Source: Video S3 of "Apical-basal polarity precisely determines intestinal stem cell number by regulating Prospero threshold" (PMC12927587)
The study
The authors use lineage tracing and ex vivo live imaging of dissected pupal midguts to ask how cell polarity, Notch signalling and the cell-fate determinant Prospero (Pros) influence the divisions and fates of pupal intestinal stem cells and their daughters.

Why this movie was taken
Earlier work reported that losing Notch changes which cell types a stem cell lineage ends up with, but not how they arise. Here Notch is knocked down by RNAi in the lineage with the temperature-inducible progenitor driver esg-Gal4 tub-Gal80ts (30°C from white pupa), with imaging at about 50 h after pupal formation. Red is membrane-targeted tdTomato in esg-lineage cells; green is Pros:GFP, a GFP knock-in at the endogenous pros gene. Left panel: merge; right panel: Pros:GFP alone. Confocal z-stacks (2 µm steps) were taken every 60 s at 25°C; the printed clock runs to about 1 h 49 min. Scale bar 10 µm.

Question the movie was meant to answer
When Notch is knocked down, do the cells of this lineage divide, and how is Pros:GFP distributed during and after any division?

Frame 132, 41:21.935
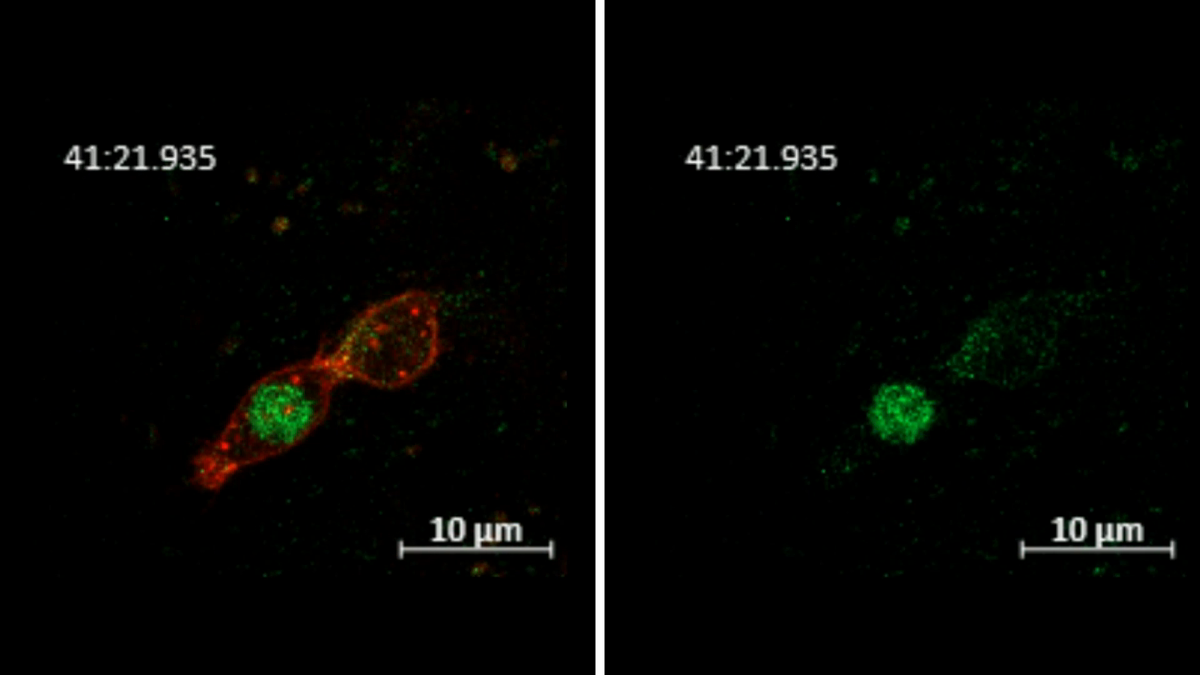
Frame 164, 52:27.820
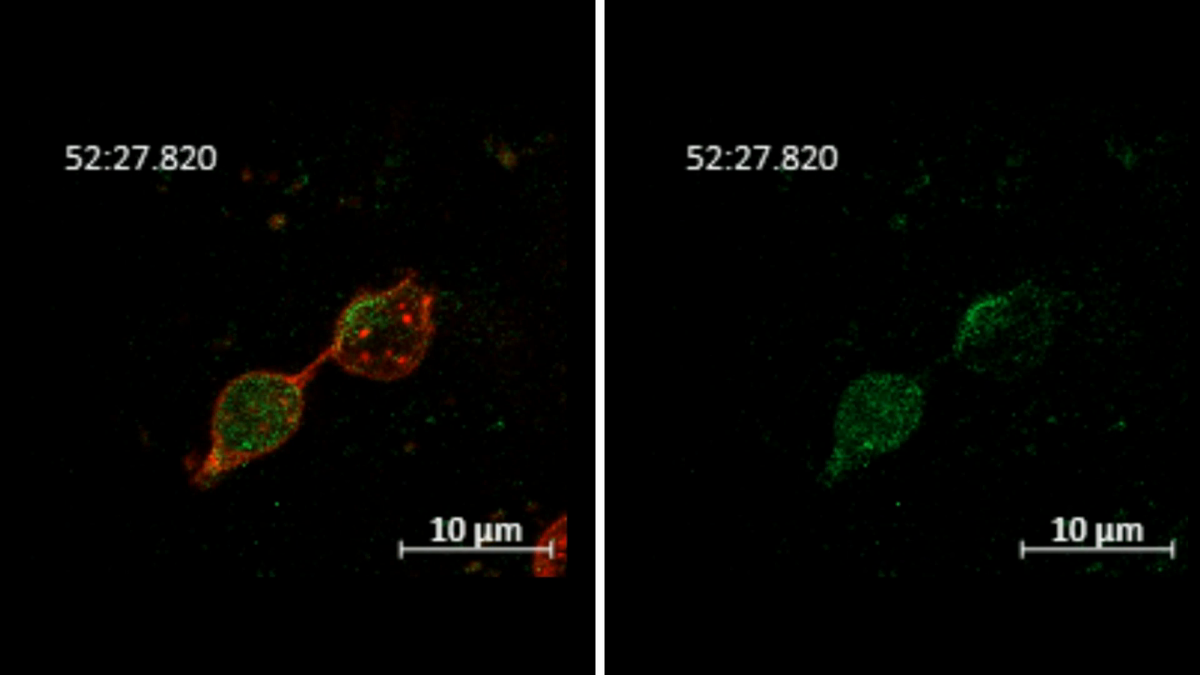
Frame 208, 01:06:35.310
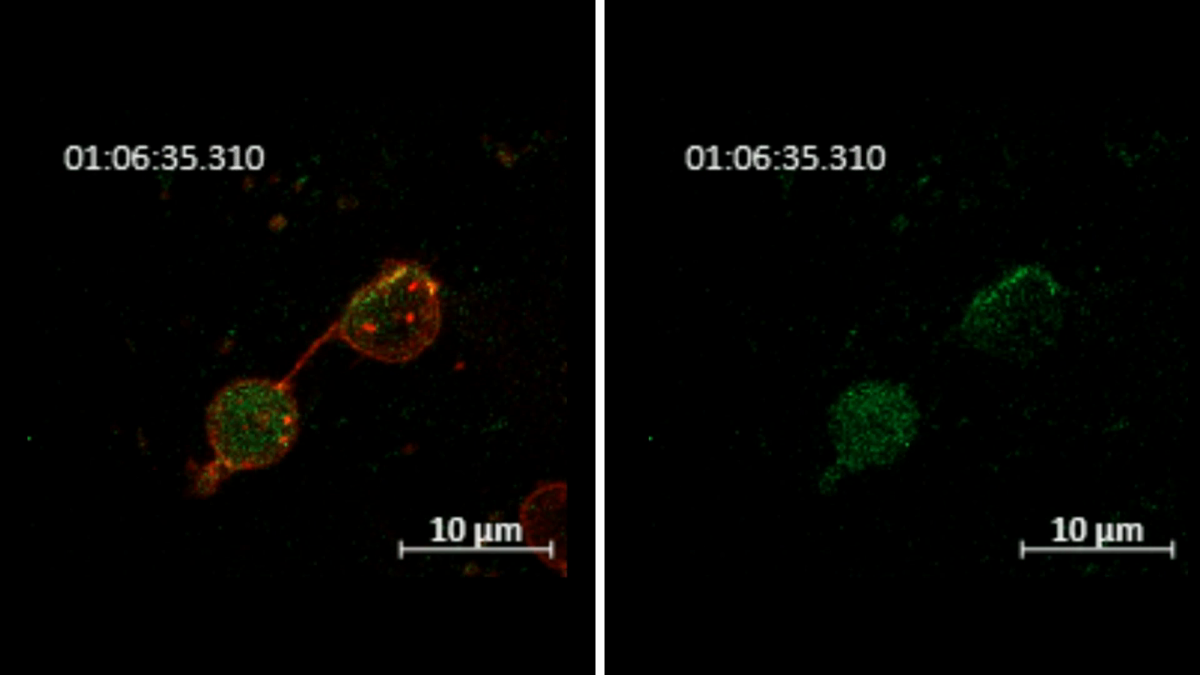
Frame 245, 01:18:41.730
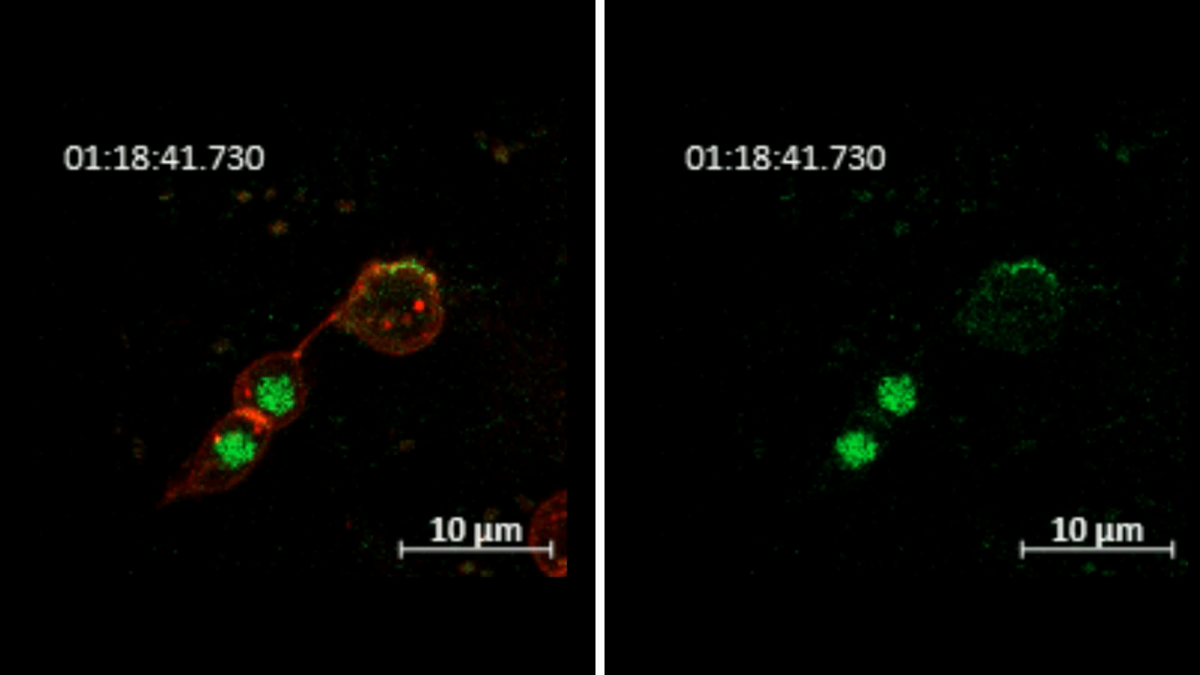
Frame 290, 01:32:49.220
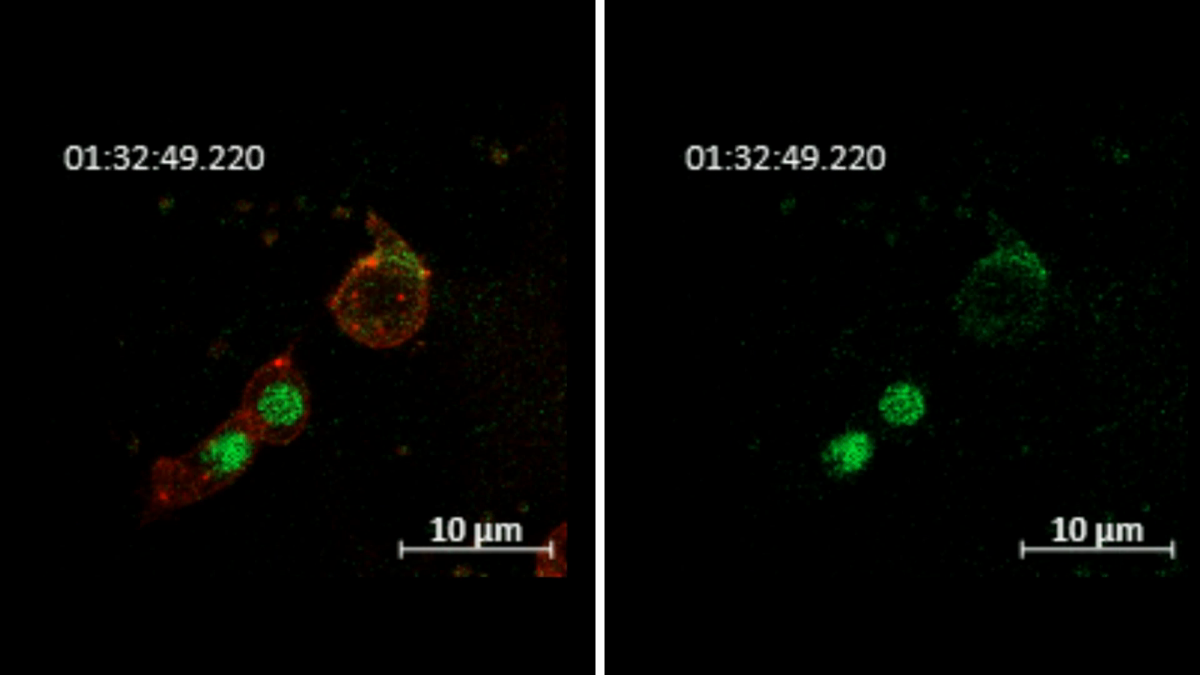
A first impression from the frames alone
The cortical Pros domain travels around the cell while other landmarks stay put, arguing against whole-cell rotation. Seen: Pros:GFP first gathers at the neck side (about 38 min), lies on the flank at 46-60 min, caps the apex by 66-80 min and faces roughly away from the sister by 93 min. Meanwhile the tether stays attached on the sister side, and in most frames from 52 to 84 min the bright tdTomato puncta stay on the opposite flank or lower on that side. The angle between Pros arc and puncta therefore shrinks. Inference: a rigid roll of the whole cell should carry all three together, so the polarity domain more likely slides or is rebuilt along the cortex. Puncta can move independently, so this is suggestive only. A mobile crescent of this kind would mean the division axis is set late, during mitosis. Known: mitotic spindles of adult gut stem cells can re-orient.

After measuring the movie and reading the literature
Fate-protein patch shifts before a gut cell divides
In one fly gut precursor cell with Notch knocked down, the patch of the fate protein Prospero shifts about 60 degrees around the cell edge before division and ends near the division axis, while two attachment points barely move; the film cannot tell whether the patch slides, is rebuilt or tilts in depth.

This rests on one cell, and the decisive tests (z-stacks, spindle and apical markers, bleaching, more cells) cannot be run on the flat movie.

When a stem cell divides unequally, a fate protein gathers on one side of its cortex and one daughter inherits it. In this Notch-knockdown movie the Pros-low progenitor rounds up while a thin membrane tether still links it to its sister, builds a Pros:GFP patch and divides at about 97-100 min, Pros going to the outer daughter. The first reader saw the patch travel while tether and puncta stayed put.

The travel is real in projection. About the cell's own centre, Pros points to ~137° at 50-58 min, ~101° at 63-72 and ~75-81° at 77-92. The tether shifts by about 10° and a red mark at the protrusion base by at most about 10°. Green along the tether direction changes from towards the sister to away from it (+0.97 to -1.0 µm), which a roll about the tether would not do. An in-plane roll would need both attachments to slip together. The puncta add nothing: in all 8 windows they are spread about evenly over both halves. The neck start is unmeasured.

Sliding is not shown. Before ~58 min green reaches 3-4 µm inside the edge; later it is a thin rim cap. At 61-67 min two lobes coexist, and a sum of early and late patterns beats a shifted one in 5 of 5 windows, with one extra parameter. I favour, as inference, fading of an early flank domain and rebuilding of a cap at the outer pole. Tilt out of the plane, or mere maturation of the crescent, remain serious rivals. My rotation test has no power away from the two attachments. The late cap matches the axis of cytokinesis and the early patch does not, but no spindle is marked.

The control is not clean. In Video S1 the crescent lies on its final side from about 3 min but still drifts ~30°, beside many blebs. S2 and S4 have no crescent.

The paper reports asymmetric Pros segregation and shows both end positions in Fig 1J and S1C without comment; its fixed metaphase angles are unchanged by Notch RNAi. The printed 70 min panel resembles the 55 min panel and disagrees with the movie. Mitotic re-orientation of adult gut stem cells is known, as are misplaced crescents in neuroblasts. What is left as new is a single suggestive case, worth checking in the original stacks.

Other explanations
1. Out-of-plane tilt: the crescent first faces partly up or down and then comes into the plane. FOR: green 3-4 µm inside the edge until ~58 min, then a thin rim; 2 µm z steps; it is not stated whether the movie is a projection or a slice. AGAINST: both attachments hold their angles, and tilt about the tether axis alone cannot flip the along-tether component. 0.3; may coexist with the main reading.
2. In-plane roll of the cell body: needs tether and protrusion base to slip ~50-60° over the surface together, which is possible if both are external anchors. 0.1. The puncta argument does not contribute.
3. Maturation, not movement: the early green is cytoplasmic or early cortical recruitment and the true crescent forms only after ~62-67 min at the final pole. FOR: deep early signal, two-lobed intermediate. AGAINST: an early flank rim peak is also visible. 0.35; overlaps with rebuilding.
4. Thick membrane or red bleed-through making the cap: correlation of red and green mostly 0.2-0.6, but green peaks between the two red maxima at 72-82 min, and Pros ends in the outer daughter's nucleus. 0.1 as a full account.

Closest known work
Nearest opened: PMC6277200 (passages): live adult ISCs, 8 of 10 mitotic cells re-orient by >=15° and 4 by >=30°. Same: late change of orientation in fly gut stem cells. Differs: adult, chromatin axis, no fate-determinant crescent. Left as new: only that a Pros domain shifts in one pupal Notch RNAi progenitor while its tether does not.
PMC6138640 (passages opened): last-born daughter interface biases where the neuroblast's Baz crescent forms; misplaced crescents carry the spindle; authors cannot exclude whole-cell rotation. Same question and a tethered sister; differs: neuroblasts, axis between cycles, apical marker.
PMC6524966, PMC8641948, PMC8174105, PMC5783611 (not opened, search abstracts): cortical flow of Par domains, membrane polarisation and stepwise Miranda polarisation in neuroblasts. Similar dynamics, other cell type.
PMC10701448 (passages opened): authors' imaging protocol; none of the returned passages concerns crescent motion.

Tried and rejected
Puncta as a landmark: rejected, scattered and near 50/50. Stage drift: excluded in the patch that registered; the other gave a spurious ~48 px. Landmark-free red texture rotation: no power. Interior red and green texture: noisy, e.g. one green setting gave -4.6 ± 2.3° at lag 1, not reproduced at other settings. Segmentation before 41 min failed, so the neck start is by eye only. S2 and S4 cannot test the claim. S1 measurement includes blebs and shows ~30° drift, so S1 is not a clean fixed-crescent control. Spindle or plate unmarked, so the timing of axis setting is unmeasured.

